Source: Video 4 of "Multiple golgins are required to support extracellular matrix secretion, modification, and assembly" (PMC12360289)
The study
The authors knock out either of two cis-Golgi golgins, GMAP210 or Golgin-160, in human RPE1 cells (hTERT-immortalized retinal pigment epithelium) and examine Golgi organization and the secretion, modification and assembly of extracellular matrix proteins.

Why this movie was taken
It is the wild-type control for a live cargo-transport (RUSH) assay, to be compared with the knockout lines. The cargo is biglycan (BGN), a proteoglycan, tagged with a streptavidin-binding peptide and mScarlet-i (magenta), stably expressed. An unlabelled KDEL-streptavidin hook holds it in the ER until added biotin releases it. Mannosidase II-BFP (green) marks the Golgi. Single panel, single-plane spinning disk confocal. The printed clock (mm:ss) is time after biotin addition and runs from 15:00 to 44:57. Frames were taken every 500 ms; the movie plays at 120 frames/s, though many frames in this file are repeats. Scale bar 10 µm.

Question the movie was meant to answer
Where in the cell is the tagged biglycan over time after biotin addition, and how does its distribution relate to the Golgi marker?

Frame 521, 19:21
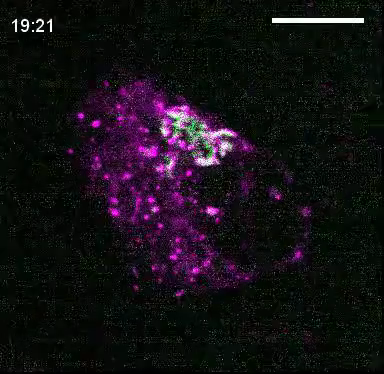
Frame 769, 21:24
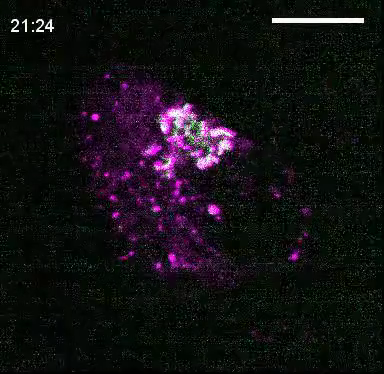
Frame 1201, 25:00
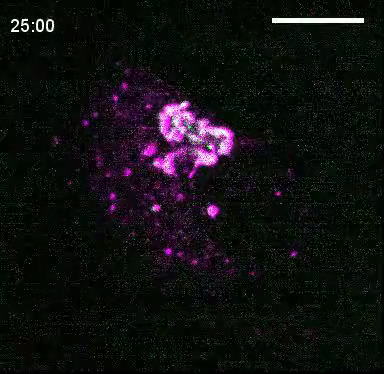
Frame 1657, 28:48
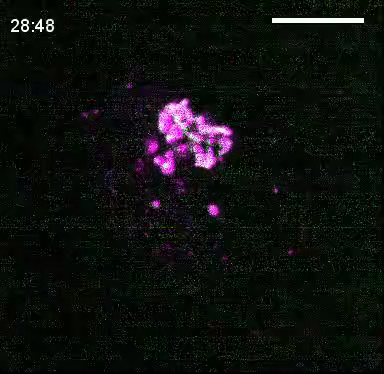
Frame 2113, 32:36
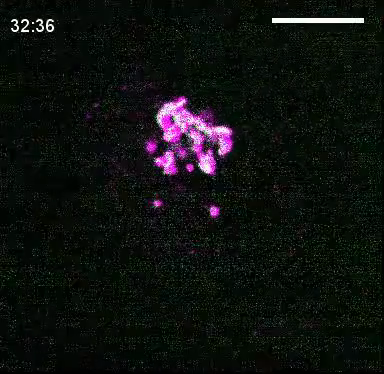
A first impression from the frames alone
A biglycan compartment forms where no mannosidase II was visible and stays beside the Golgi for about 26 minutes. At 15:00 to 17:36 no clear mannosidase II element sits here. A compact, biglycan-rich, enzyme-poor body appears by about 18:27 to 19:18. It keeps its place relative to the ribbon through 44:57, while ordinary puncta around it empty. An ER-Golgi intermediate would be expected to fuse or dissipate within minutes. This body does neither, and later it looks like one more lobe of the Golgi cluster, with only weak enzyme overlap. Inference: it may be a cis-Golgi or intermediate element built by arriving cargo that slowly acquires enzymes, a cargo-storing domain that excludes mannosidase II, or a Golgi element whose enzyme was too dim to see.

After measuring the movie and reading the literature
Dim Golgi fragment that fills with released cargo
In this one cell, the biglycan patch said to form where there was no Golgi enzyme in fact builds up against a faint enzyme spot present from the first frame, so it is most likely a small or out-of-focus piece of Golgi filling with cargo.

Untested first: no cis-Golgi, ERGIC or TGN marker and only one focal plane exist here, so what this membrane is, and why its enzyme signal is weak, is inference. Everything below concerns one body in one cell.

After biotin frees biglycan from the ER, a round cargo patch does build up beside the Golgi ribbon. It rises above its surroundings by 17:00, is strong by 19:00, and forms one unbroken track to about 45 min. The first reader was right about that.

The surprise was that no mannosidase II had been there. Averaging frames 1-78 shows a discrete enzyme spot at the site, excess 30, with almost no cargo yet. None of 800 search-matched positions reaches it (max 19.0), and bleed-through would give about 5. The first reader named this as the refuting result.

Cargo then gathers to one side. Part of the offset is a 1-2 pixel channel shift shared by ribbon and satellites; the excess peaks near 3 pixels (about 0.3 um) at about 21 min and is gone by about 32 min. The paper states and plots this sequence: biglycan first beside mannosidase II, then over it. Of three detached bodies linked from about 19 min to the last minute, 3 of 3 had an enzyme spot at 15:00. The best reading is a small or partly out-of-plane Golgi element filling with cargo.

Several measurements go against a simple version. The enzyme signal rises, falls almost to the bleed-through line at 28-30 min, then rises again; ribbon signal is nearly constant. A focus or rotation change would do this, as might local maturation; I could not separate them. Enzyme-negative cargo spots lasting over 10 min do exist: five here, all peripheral and gone by about 31 min, and candidates in each of five other movies, some lasting to the end. My earlier statement that none existed is withdrawn. Those tracks were not drift-corrected to time zero, so they neither confirm nor exclude the reader's idea elsewhere. The paper reports lasting mannosidase-negative puncta for SPARC in knockouts. Finally, a second small body appears beside the ribbon at about 30-31 min and later carries weak enzyme; it may have come off the ribbon.

In mini-stacks of other cells a cargo can stay over 30 min, so long residence is not strange for a Golgi element. I keep the score low: a real body, but the missing enzyme was a dim one, and the filling sequence is already in the paper.

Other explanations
(1) A cis-Golgi or intermediate element grown by arriving cargo beside a pre-existing dim enzyme element and merging with it: about 12%. For: early excess offset and late enzyme rise. Against: cis-first filling of one stack gives the same, and the enzyme also rises and falls before 30 min. (2) A cargo-storing domain excluding mannosidase II: about 3%. For: 28-30 min minimum. Against: enzyme stays above the bleed-through line in every block (minimum 12) and the offset vanishes. (3) De novo element with no earlier enzyme: about 2%; contradicted by frames 1-78, unless the early spot is a neighbour. (4) Artefact (noise, bleed-through, several bodies crossing): about 1%; nulls, fit and kymograph speak against it. Focus or rotation would explain the enzyme dips, since ribbon green is nearly constant (median 132 to 122), but it was not tested.

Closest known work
PMC12360289 (opened, passages): nearest; same cell, same adjacent-then-overlap sequence; left as new is only this one element's time course, including its enzyme dip. PMC6294550 (opened, passages): in nocodazole mini-stacks of HeLa cells, RUSH cargo enters cis cisternae and one cargo stays over 30 min, with ManII an inner ring; other cells, cargo and treatment. PMC6504898 (opened, passages): in yeast, cargo stays in a cisterna while markers change; analogy only. PMC8999060 (abstract): cargo domains on arrival. PMC13296370 (abstract): Golgi satellites outside the ribbon in airway secretory cells; no RUSH cargo.

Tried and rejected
Withdrawn: '0 of 3 movies show a long-lived cargo body at an enzyme-free site'; tracking found such candidates. Withdrawn: a single steady late enzyme rise; the course is non-monotonic. Withdrawn: long residence as evidence by itself; five enzyme-negative peripheral spots also lasted 10 min or more, though they faded by about 31 min. Backward cargo tracking before 17:00 slid onto a neighbouring patch. The first bleed-through fit (slope 0.445) probably included the printed clock and was redone with it cut out. Fixed-window tracking of lobes in videos 5 and 6 jumped between structures. In an early window, magenta puncta had green excess up to 26.6, probably the satellite elements, which that control did not exclude. Red is near display saturation in the ribbon, so ribbon ratios are not used.

